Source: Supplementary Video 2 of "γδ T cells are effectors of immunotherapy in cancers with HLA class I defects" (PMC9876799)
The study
The authors isolate γδ T cells from human mismatch repair-deficient (MMR-d) colon cancers, sort them by the surface receptor PD-1, expand them in culture, and test how they respond to cancer cells with or without HLA class I.

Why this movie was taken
It is part of a live-imaging co-culture assay comparing two γδ T cell populations from an MMR-d colon cancer. The targets are HCT-15 human colorectal cancer cells (B2M-deficient, HLA class I negative) with a red nuclear fluorescent protein (mKate2). A caspase-3/7 reagent in the medium turns green in apoptotic cells; green plus red in a cancer cell appears yellow. Left panel: PD-1+ (Vδ1+) γδ T cells. Right panel: PD-1– (Vδ2+) γδ T cells. The T cells carry no stated fluorescent label. Phase contrast with red and green channels, IncuCyte system; the methods state hourly images and 4 T cells per seeded cancer cell. T cells are added at 5 h; the clock runs from 0 to 17 h. Scale bar 400 µm; each field 1.75 x 1.29 mm.

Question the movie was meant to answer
Does cancer cell apoptosis occur after γδ T cells are added, and does it differ between the two populations?

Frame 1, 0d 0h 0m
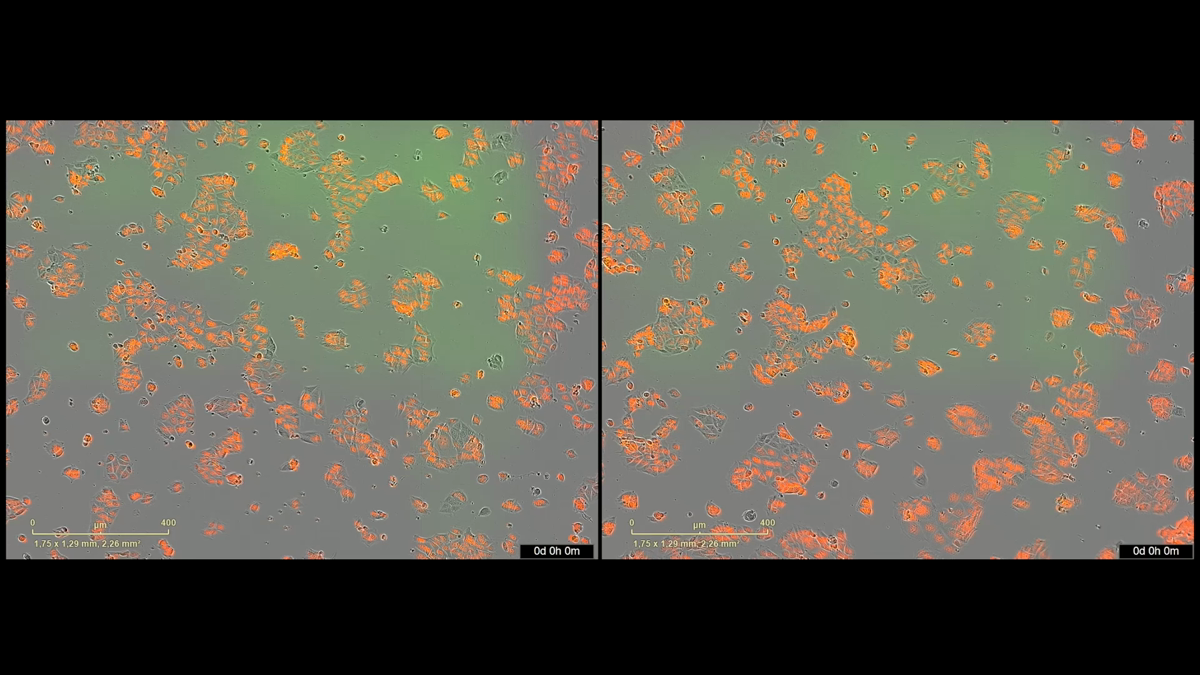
HCT-15 colorectal cancer cells are growing here as an untreated epithelial culture, five hours before any T cells are added. They lack B2M, so they cannot assemble HLA class I at the surface, which hides them from conventional CD8 αβ T cells. γδ T cells do not need peptide presented on HLA class I. In other work they sense stressed or transformed cells through their TCR and NK-type receptors such as NKG2D, then kill by releasing perforin and granzymes or by engaging death receptors. Both routes can activate caspase-3/7, which the reagent reports. The experiment asks whether PD-1+ Vδ1+ and PD-1– Vδ2+ cells differ in triggering this in the same target.

The cancer cells look healthy and similarly abundant in both wells: most sit in flat, cohesive islands with mKate2-positive nuclei, alongside small clusters and single cells. Some cells within islands have little mKate2, probably from uneven reporter expression, so nuclear signal undercounts them. Scattered rounded, bright-edged cells could be dividing, loosely attached or dying; shape alone cannot say. Caspase-3/7 signal is not evident as distinct cell-sized spots, and the diffuse haze is uneven background rather than apoptosis. Baseline death therefore appears low, with room between islands for T cells to reach their edges.

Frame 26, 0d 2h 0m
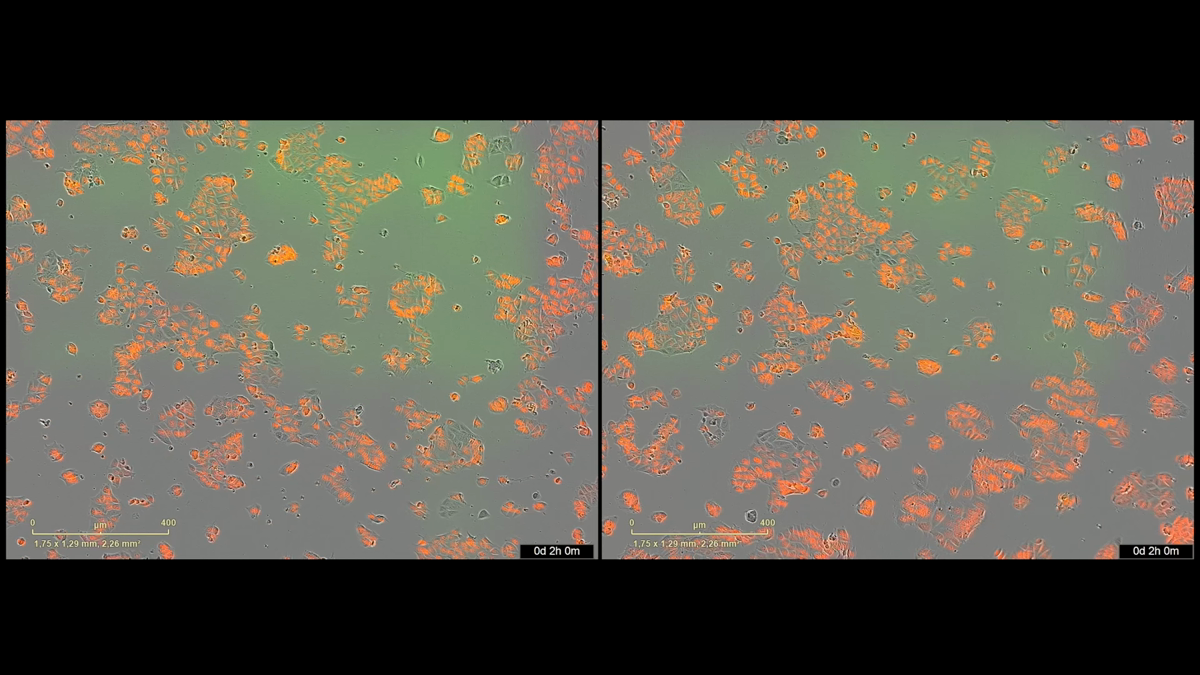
The HCT-15 cells are remodelling their islands while remaining viable, still three hours before T cells are added. Most islands stay where they were, but their edges and nuclear arrangement shift, and a curved island in the PD-1+ well has partly filled its notch. This fits cells crawling and spreading while held to their neighbours, probably by cadherin junctions, with actin-driven protrusions at free edges. Not every group expands: a small rosette nearby has drawn in and become more compact.

Near that curved island, a bright rounded cell and a rounded pair are flatter two hours later and keep their mKate2. That favours division or reattachment over death for these cells, though cleavage itself is not resolved.

No distinct cell-sized caspase-3/7 signal appears in either well, so these changes are probably ordinary epithelial motility and growth. Both target populations remain comparable, and shape change alone should not be read as killing later.

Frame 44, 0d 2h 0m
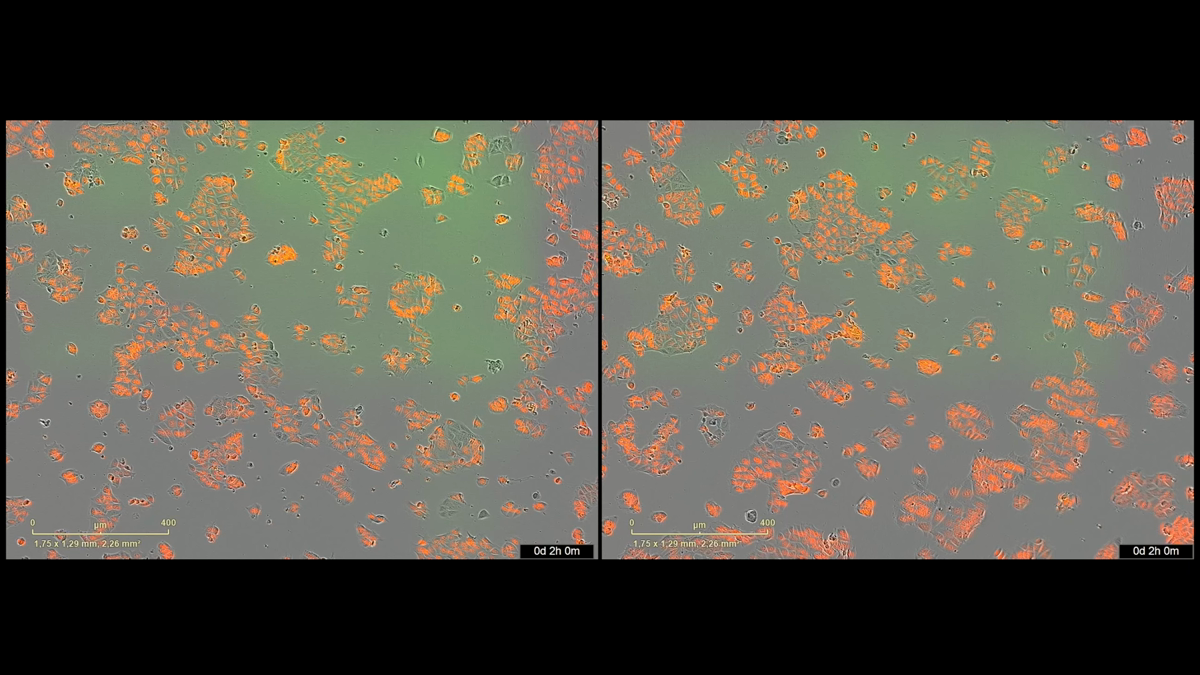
The HCT-15 cells show no new behaviour here: the clock stays at 2 h and every island, rounded cell and mKate2-positive nucleus holds its position and shape, so this is the same hourly time point held on screen. The stillness does not mean that the cells have stopped crawling or dividing, and it adds no further evidence about survival.

The baseline therefore stands as described: both wells hold viable, cohesive cancer cell islands without distinct cell-sized caspase-3/7 signal, and T cells are still three hours from being added.

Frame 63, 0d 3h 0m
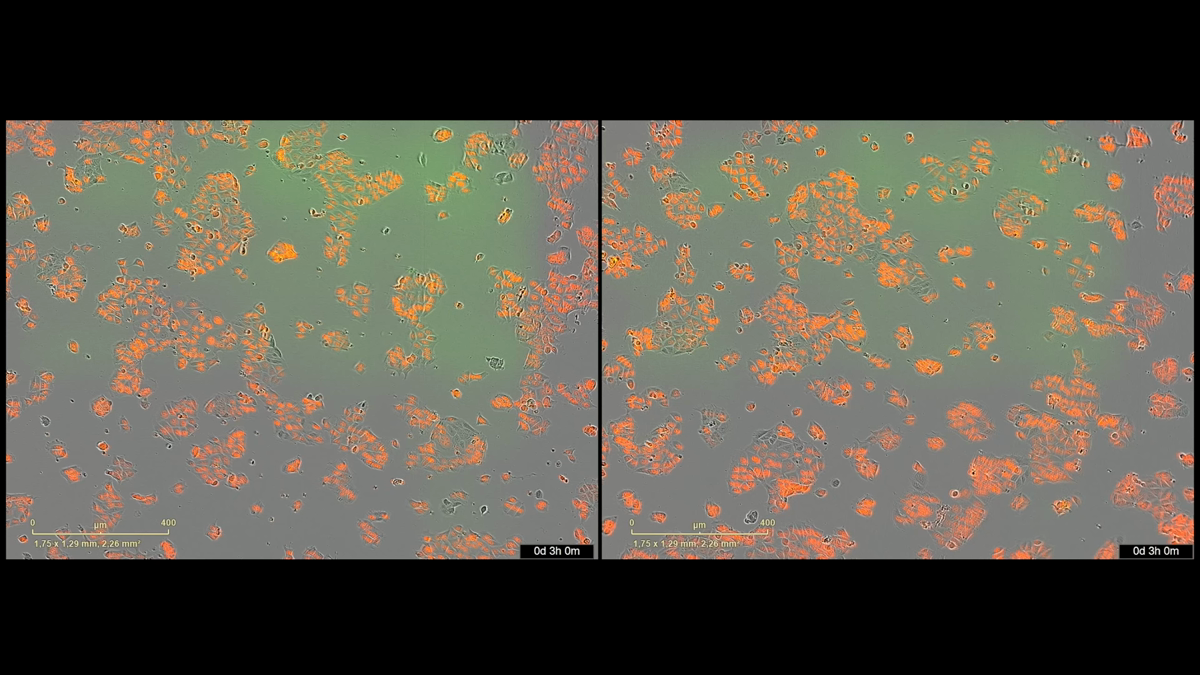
The HCT-15 cells keep rounding, flattening and shifting within stable islands, still two hours before T cells are added. In the PD-1– well, one mKate2-positive cell in the gap between two lower islands, where only flat cells lay an hour earlier, is now a bright-edged sphere. Mitotic rounding is a likely cause: actomyosin tension and osmotic pressure round a cell up while its substrate adhesions loosen. Detachment or early death remains possible until it divides, respreads or activates caspase.

Nearby, bright rounded cells on top of another island are no longer prominent and the island looks flatter, so rounding here can be transient. Two small neighbouring groups have also come into contact, probably by crawling and spreading.

A compact, rounded cluster in the same well looks slightly yellower, but thick, bright cells over uneven background could produce this, so it is not clear caspase-3/7 activation. Elsewhere neither well shows distinct apoptotic signal, and baseline death still appears low.

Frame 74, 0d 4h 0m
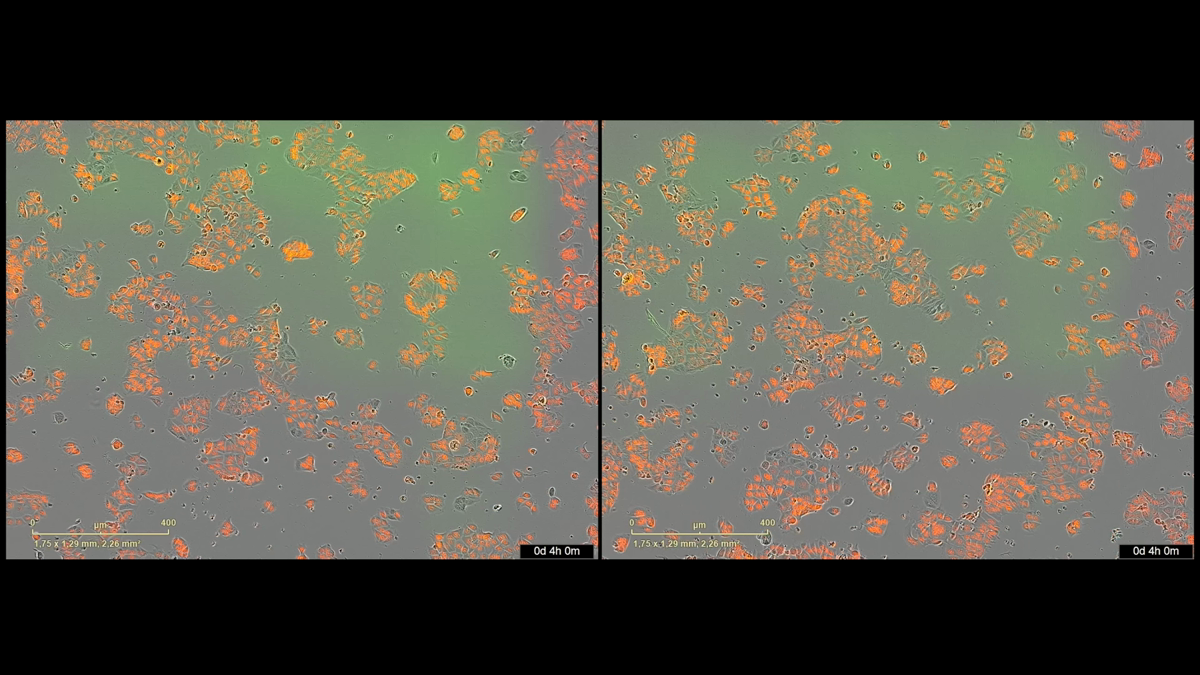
The HCT-15 cells remain a viable epithelium, and γδ T cells have not clearly arrived yet. Small, round, phase-dark bodies without mKate2, about 10 µm across, have become roughly three times more numerous in the gaps of the PD-1– well since 3 h, while the PD-1+ well gains only a few, near its lower edge. Loose dead cells and debris stirred up by handling could explain them: both fields shifted together, and similar small bodies had already collected on one lower island of the PD-1– well at 3 h. Some could be lymphocytes that settled early, because the size fits and nothing labels the T cells, but they are still sparse for four T cells per seeded cancer cell. The shared shift also means that island displacement here is not migration.

Cancer islands in both wells stay joined and keep their mKate2-positive nuclei, and neither well shows cell-sized caspase-3/7 signal. Baseline death is therefore still low just before the stated addition at 5 h, and these extra bodies have not triggered detectable apoptosis.

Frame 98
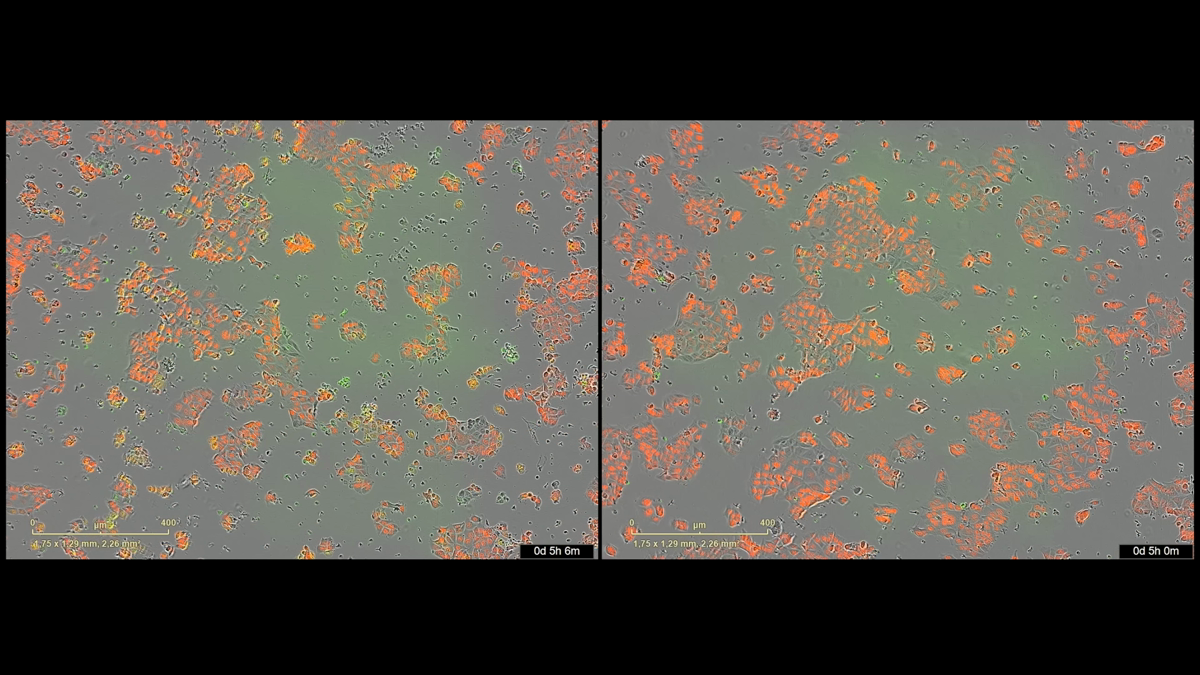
Γδ T cells have now clearly arrived in both wells, and HCT-15 cells in the PD-1+ well are already activating caspase-3/7. Numerous small, often elongated cells fill the gaps, as expected from the stated addition at 5 h.

In the PD-1+ well, loose small cells are more than three times as numerous as at 4 h, and many crowd around small cancer clusters and island edges. Caspase signal overlaps mKate2 there, and two groups with little mKate2 that were unlabelled at 4 h are now positive. This is local signal despite weaker background haze, so it probably reports real apoptosis, though dying T cells may contribute. Such early onset suits perforin-delivered granzyme B, which can cleave caspase-3 directly, but the route is not shown.

The PD-1– well has only scattered positive spots and largely intact islands. It also has less than half as many loose small cells in its gaps, so its T cells may still be settling. Fewer or later contacts could therefore explain part of the difference at this time point.

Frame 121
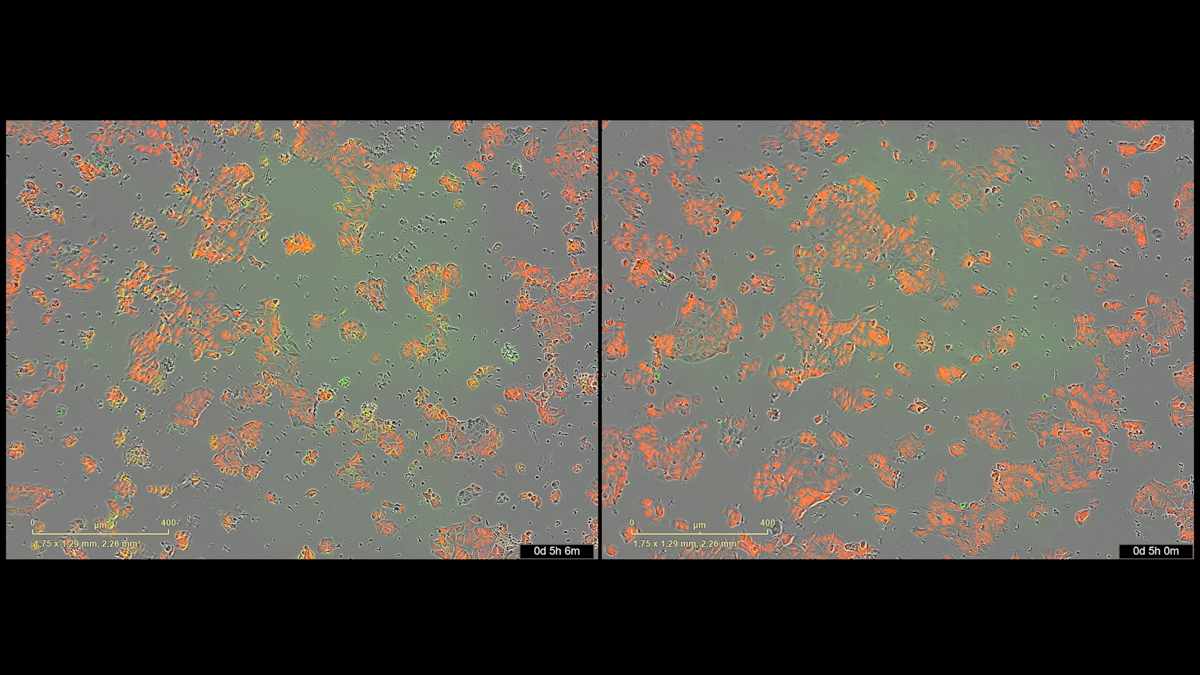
The co-cultures show no new behaviour here: the clocks stay at 5 h 6 min and 5 h 0 min, and every cancer island, T cell and caspase-3/7-positive spot stays in place, so this is the same time point held on screen. T cell crawling, target contact and death during this interval are simply not sampled.

The comparison therefore rests on a single time point after T cell arrival. Caspase-3/7 activity is more widespread among the crowded clusters of the PD-1+ well, while the PD-1– well has only a few positive spots, one of them beside a large island whose cells remain spread and joined. The six-minute offset between wells is probably too short to account for that gap, but uneven T cell contact still could. Later time points must show whether the PD-1– cells kill more slowly or simply kill less.

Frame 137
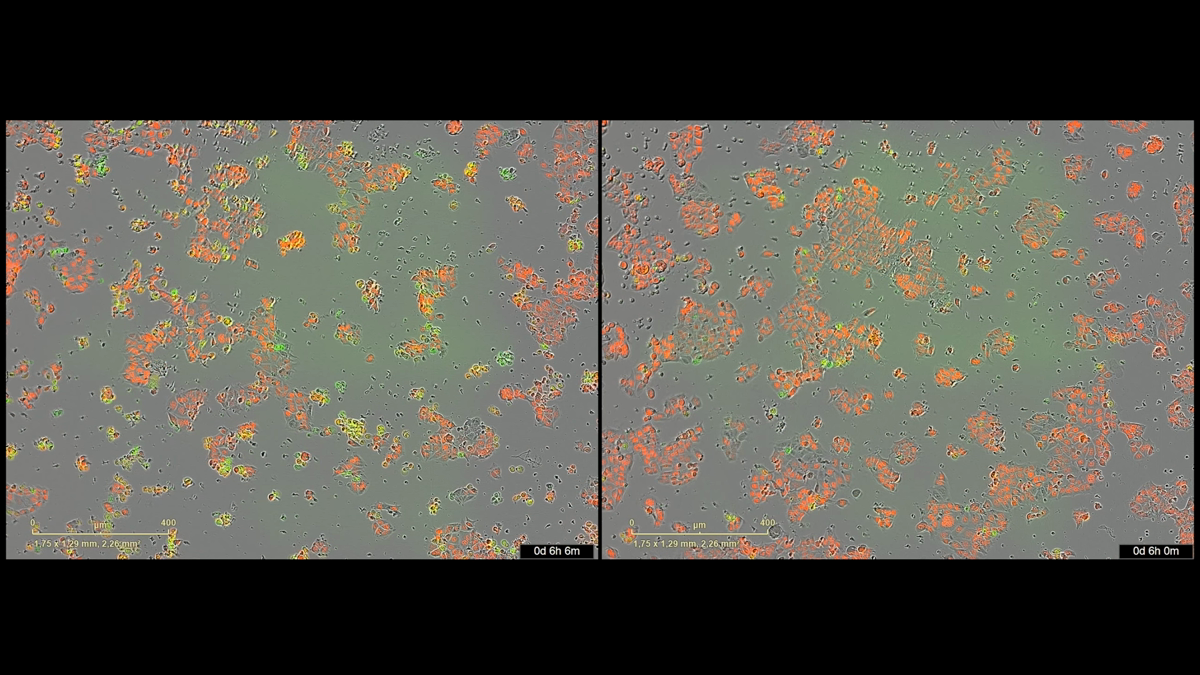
HCT-15 cells in the PD-1+ well are now dying and losing their epithelial attachments. The curved island has collapsed into compact clumps with strong caspase-3/7 signal, and a flatter group lower in the well has become a heap of bright spheres positive for both caspase and mKate2. Active caspases can drive this by cleaving ROCK1, which increases actomyosin contraction (PMC8087448), and by cutting adhesion proteins. Beside that heap, a cohesive island has broken into rounded mKate2-positive cells, several without clear caspase signal, so detachment may precede detectable activation or follow another form of injury. Small clusters and island edges are hit most, while many cells within larger islands remain joined and caspase-negative, so T cell access probably contributes.

In the PD-1– well, loose small cells have about doubled within this hour and now match the PD-1+ well in density, so T cells were still settling here at 5 h. Local apoptosis accompanies their arrival, notably along the lower edge of a central island, but most islands stay spread. These T cells may therefore kill too. At least part of their delay probably reflects later contact rather than slower killing. Dying T cells could add some mKate2-negative signal in either well.

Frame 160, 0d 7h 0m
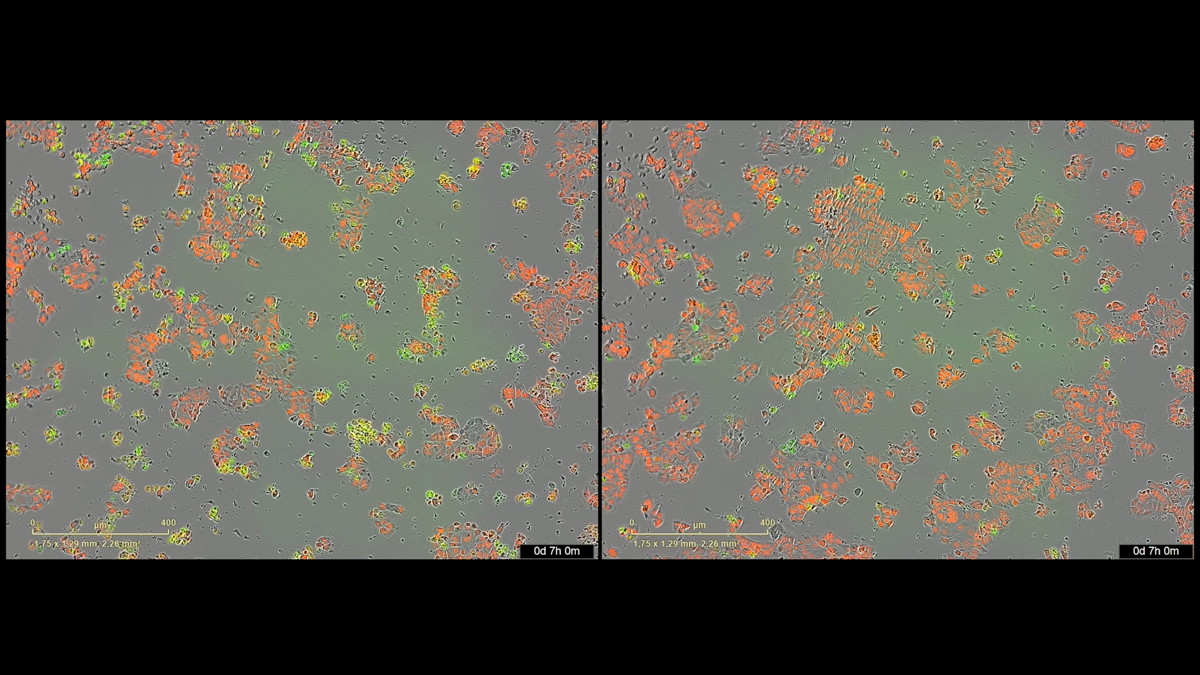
HCT-15 cells in the PD-1– well are now being damaged within their larger islands, so this population is probably killing too. A broad island that was continuous an hour ago has opened a gap in its interior. Cells along its upper edge have rounded up, and a bright caspase-3/7-positive body has appeared inside. That body has little mKate2, but so do many cells in this island, so it is probably a low-reporter cancer cell, though a dying T cell is possible. Death or detachment of a few cells would let tension in their neighbours pull such a gap open.

In the island above, a rounded group has gained caspase signal alongside mKate2, stronger evidence for cancer cell apoptosis. A compact round island next to it stays almost entirely negative, so killing is patchy.

Apoptosis is still spreading in both wells. Caspase-positive area has more than doubled in the PD-1– well and risen by nearly half in the PD-1+ well, which started higher and keeps about three times as much. The relative gap has narrowed but the absolute gap has widened. The steep PD-1– rise comes an hour after its T cells became dense, so its apparent lag need not mean slower killing per contact.

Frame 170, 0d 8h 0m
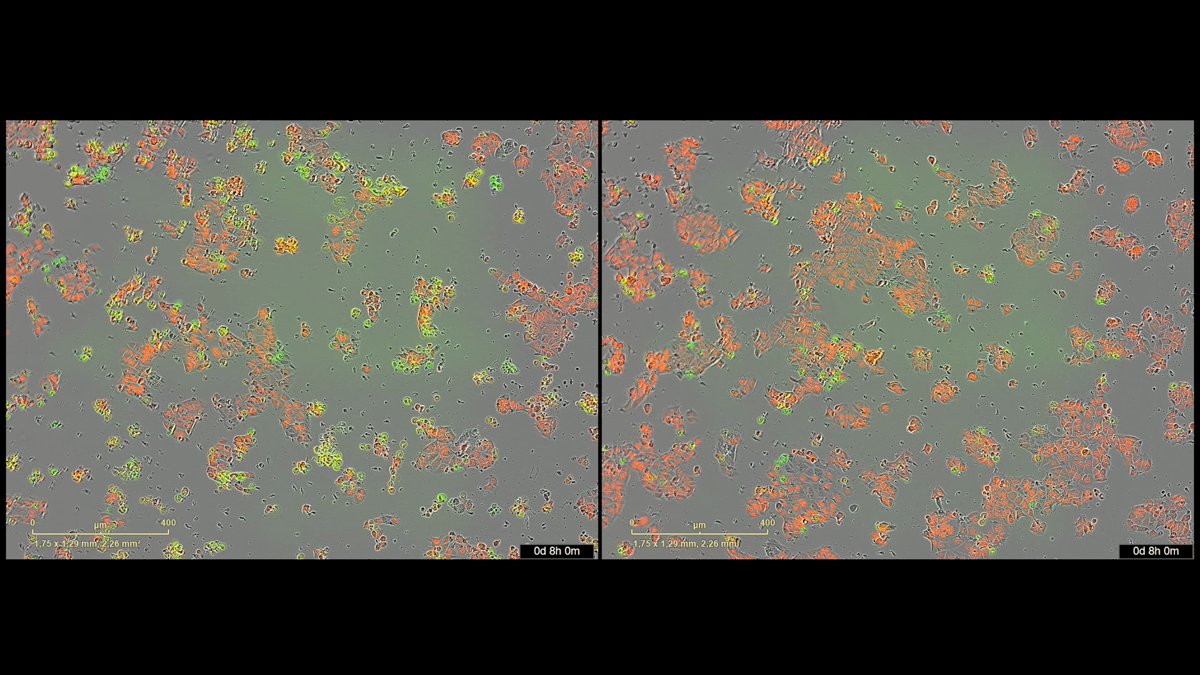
HCT-15 cells in the PD-1– well keep dying one or a few at a time while most of each island holds. The island with the interior gap has now split through its upper rim, leaving two arms of rounded mKate2-positive cells above a base that is still flat. Weakened adhesion plus contraction by attached neighbours probably pulled the rim apart, because few rim cells show caspase-3/7 signal. A small group between islands, spread and negative an hour ago, has bunched up and gained a positive cell. The compact round island remains intact, with one clearer positive cell at its edge, where T cells reach most easily.

Most cells positive at 7 h stay positive in place. Such reagents typically release a DNA-binding dye, so signal mainly records past activation, until a dead cell degrades or lifts away.

In the PD-1+ well, apoptosis remains more widespread and has extended along an upper island's edge. The dying heap seems to have shifted relative to its neighbours, probably because it has lost its anchorage.

